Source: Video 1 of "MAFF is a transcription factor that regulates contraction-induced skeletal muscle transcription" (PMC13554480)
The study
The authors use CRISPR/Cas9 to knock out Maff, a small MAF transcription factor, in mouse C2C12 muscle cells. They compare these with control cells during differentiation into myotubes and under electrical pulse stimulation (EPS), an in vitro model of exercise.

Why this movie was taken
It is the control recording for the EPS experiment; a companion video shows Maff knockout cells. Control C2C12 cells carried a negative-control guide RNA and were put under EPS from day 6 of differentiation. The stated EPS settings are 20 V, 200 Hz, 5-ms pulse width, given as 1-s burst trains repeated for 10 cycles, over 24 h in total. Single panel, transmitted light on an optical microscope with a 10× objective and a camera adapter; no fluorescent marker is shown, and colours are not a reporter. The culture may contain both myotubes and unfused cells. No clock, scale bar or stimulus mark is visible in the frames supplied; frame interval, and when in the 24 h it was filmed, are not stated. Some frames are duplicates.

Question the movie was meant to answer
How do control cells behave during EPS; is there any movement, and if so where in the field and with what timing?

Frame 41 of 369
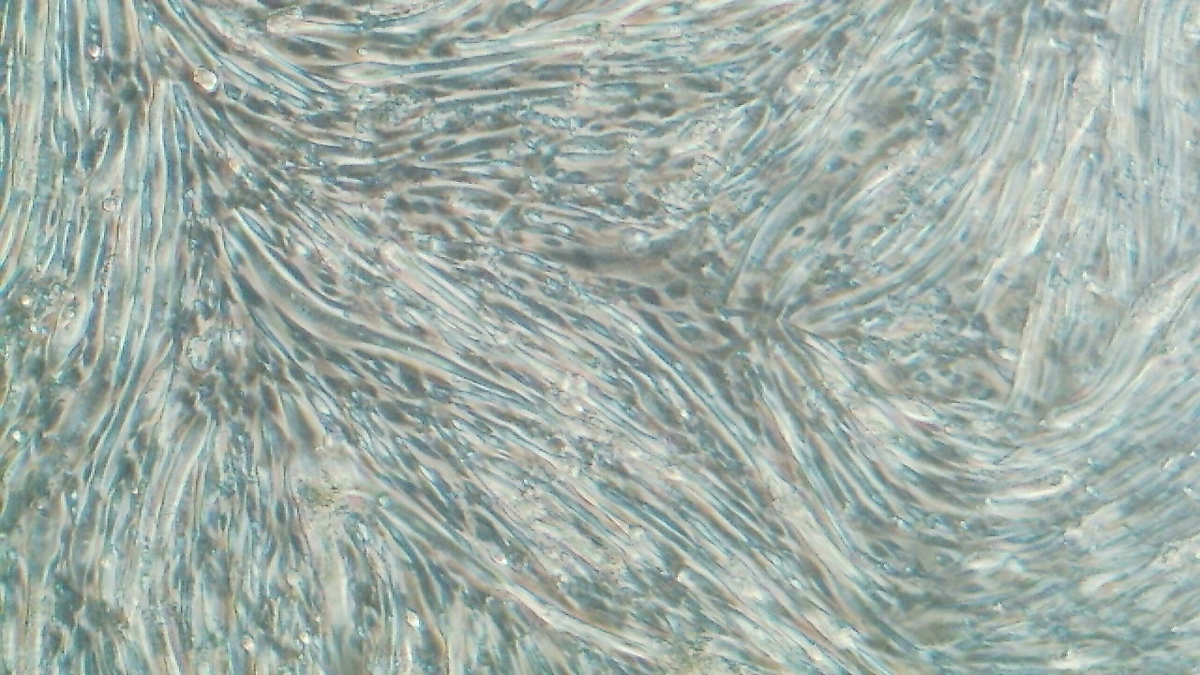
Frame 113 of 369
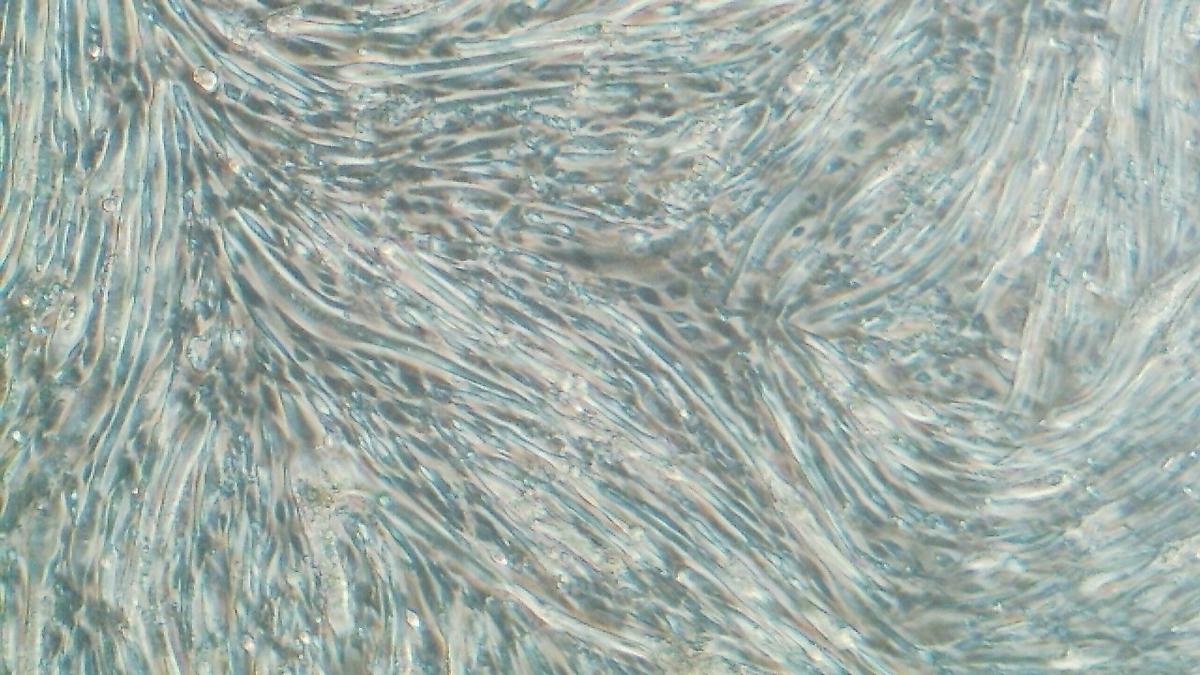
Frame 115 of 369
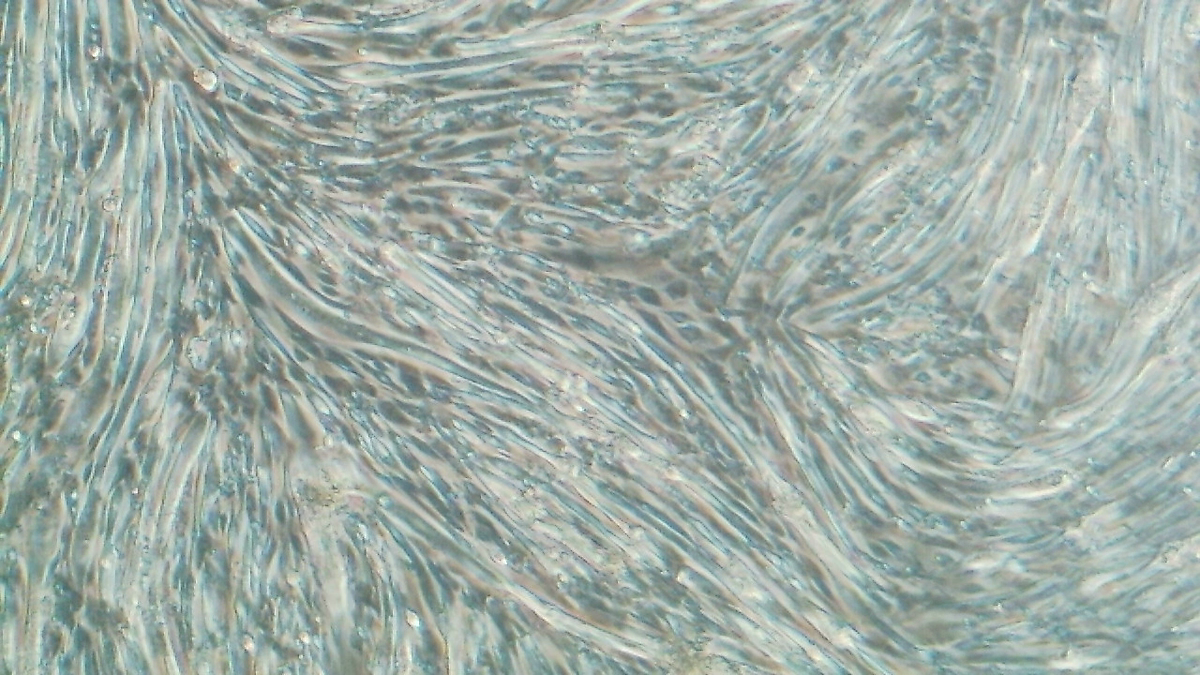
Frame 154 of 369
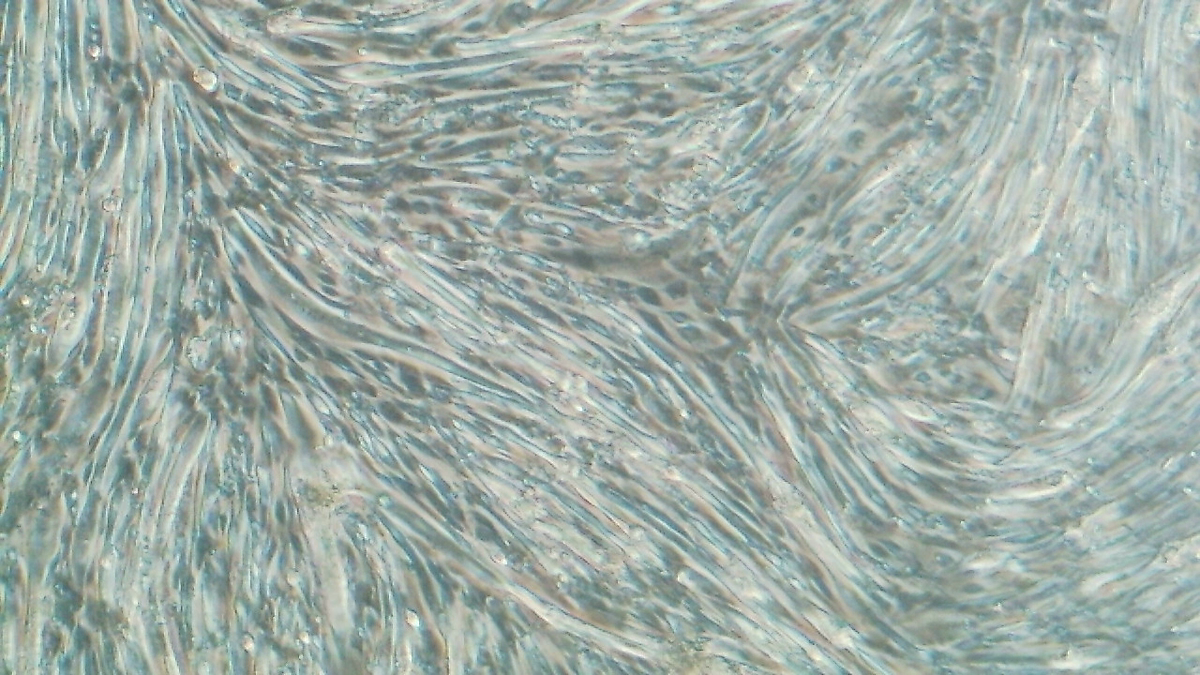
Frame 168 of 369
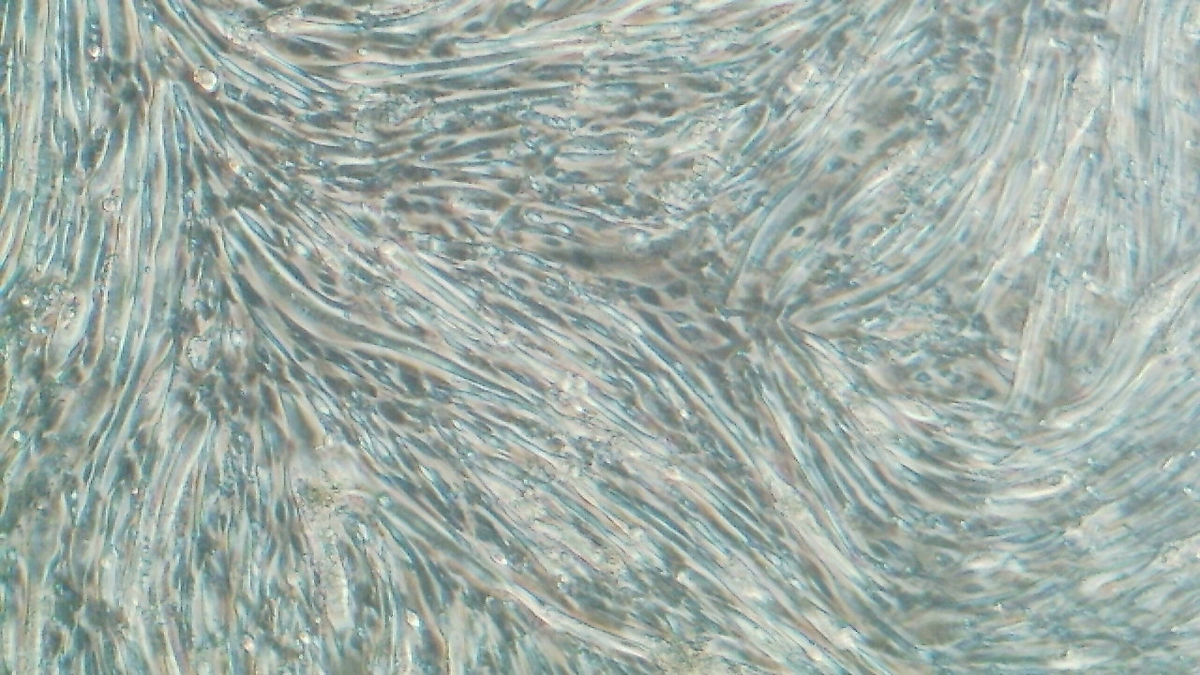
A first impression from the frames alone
One myotube is consistently out of phase with the rest: it shortens later and stays short while the others relax. In the beats sampled early (bundles moved near 32, 154, 192, 314 and 352), the pale myotube has barely moved and shortens one image update later. At frames 160 and 320 the bundles are already relaxing while it is at full shortening. The kymograph shows the same late, wide blocks each time. A shared pulse should depolarise all the cells almost at once, so a lag of several frames probably arises within the cell or its mounting. Candidates are slow calcium release or reuptake, myosin isoform or immaturity, or slack and a compliant end. This order is lost if a whole-field motion average is the only readout.

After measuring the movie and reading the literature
One muscle cell shortens late every beat
In one dish of paced cultured muscle cells, one strongly shortening myotube was behind its neighbours on the rise in all 8 separately measured contractions, but its contraction was not prolonged, and the cause is untested.

What is missing comes first: there is no calcium or voltage signal, stimulus mark or staining, so why this cell is late is untested. The evidence is one myotube in one control movie.

The dish beats nine times, every 40 file frames, but the camera delivered only 58 distinct images, about 6.25 per beat. Successive beats are sampled at shifted phases, so folding four beats gives a quarter-image time step.

The late start is real. Scaled to its own contracted pattern, the pale tube was behind both the lower central and a right-edge bundle in 8 of 8 separately measured beats; the test is weakest for beats 115 and 276. It reaches half height at about 1.8 images, against 1.25-1.36 for central and top-left bundles and 1.53 at the right edge; both four-beat epochs agree. The ten latest of 104 moving blocks all lie in the tube's column. The lag is 0.3-0.55 image, less than the 'one image update' seen by eye.

Artefacts explain the visual exaggeration but not the lag. Exposure blends poses, and tracking of this large mover jumps late. Simulating the tube with its neighbours' timing biases half-rise slightly earlier, not later. Early bundles in the same rows exclude row-by-row readout.

The second half of the claim holds only against the lower central bundle, which relaxes before the tube. Top-left bundles relax earlier still, the bundle beyond the polygonal cells almost together with the tube, and the right edge later. Time above half height is 1.10-1.19 images in the tube, no longer than elsewhere. It is a shifted twitch with a slow final re-lengthening.

That makes slow calcium reuptake or slow myosin less likely, without testing them. Later recruitment by the stimulus and a mechanical toe in a loosely held cell remain about equal. Slack delays force in human muscle, but that is not delayed shortening of the cell itself.

Against the reading: by a coarse measure two right-edge regions come close to the tube, and a small drifting region near it looked similar and was not timed. In the knockout movie 59 filtered blocks show no late outlier, but three small regions with odd timing in a looser search were not resolved. Nothing follows about genotype.

The source text reports only visible contraction in a subset of myotubes; its figures were not available to open. The nearest opened paper measures contraction and relaxation times per myotube. What remains is a single example of onset heterogeneity, of modest interest.

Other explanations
1. Camera artefact (long exposure, large motion, repeats, compression), about 8%. For: poses blend, and template tracking stays at 0 until phase 1.75 then jumps, which inflates the lag seen by eye. Against: the linear projection keeps the lag; simulating the tube with its neighbours' timing, 15 px amplitude and exposures of 0-1 image gives half-rise 1.16-1.47, biased 0.03-0.09 image earlier, not 1.8. The simulation is simplified (in-plane shortening only).
2. Slow calcium handling or immature/slow myosin, about 14%. For: the slow tail of re-lengthening. Against: half-height duration is not prolonged and right-edge bundles relax last. Not tested directly.
3. Passive dragging by neighbours, about 4%. Against: the tube is the largest mover and peaks after them.
4. Rolling shutter, about 2%. Against: the early lower central bundle lies in the same rows.
5. Travelling wave, about 2%. Against: no simple spatial gradient leading to the tube (a check map).

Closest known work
Nearest opened: PMC10427763, per-myotube contraction and relaxation times by image velocimetry in optically paced mouse myotubes; notes contraction is heterogeneous along a cell. Same kind of measure; differs in pacing and, in the passages read, gives no onset lag between neighbours. What is left as new is one example of a fixed onset lag of one cell against its neighbours.
PMC3534077 (opened): C2C12 under 1-Hz EPS, shortening synchronised with pulses, shown as an average of n=5; no lag of one cell in the passages read.
PMC2883552 (opened): time to peak and half-relaxation of rat myotubes on cantilevers.
PMC3537731 (opened): slack lengthens electromechanical delay in human biceps; whole muscle, force.
PMC5593883 (opened) and PMC12820078 (opened): passages read do not address neighbour timing.
PMC13554480 (source, opened): same movie, timing not analysed.
Seen in search only: PMC13394671, PMC4545874.

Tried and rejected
Optical flow: shows the lag but underestimates large displacement and sharpens the tube's rise. Template tracking: stays at 0 then jumps 12-15 px, nonlinear under blending. Texture loss as a marker of early activation: rejected, explained by blending. Absolute difference from the preceding image: rejected, because the reference already held early motion in some beats. Claim that the tube's twitch is clearly narrower: dropped, since it is close to the top-left bundle (1.10-1.19 against 1.19-1.22). Claim that KO has no late cell at all: narrowed, because of three unchecked small regions. Real time cannot be given; if beats were 1 Hz (an assumption) the lag would be about 50-90 ms.

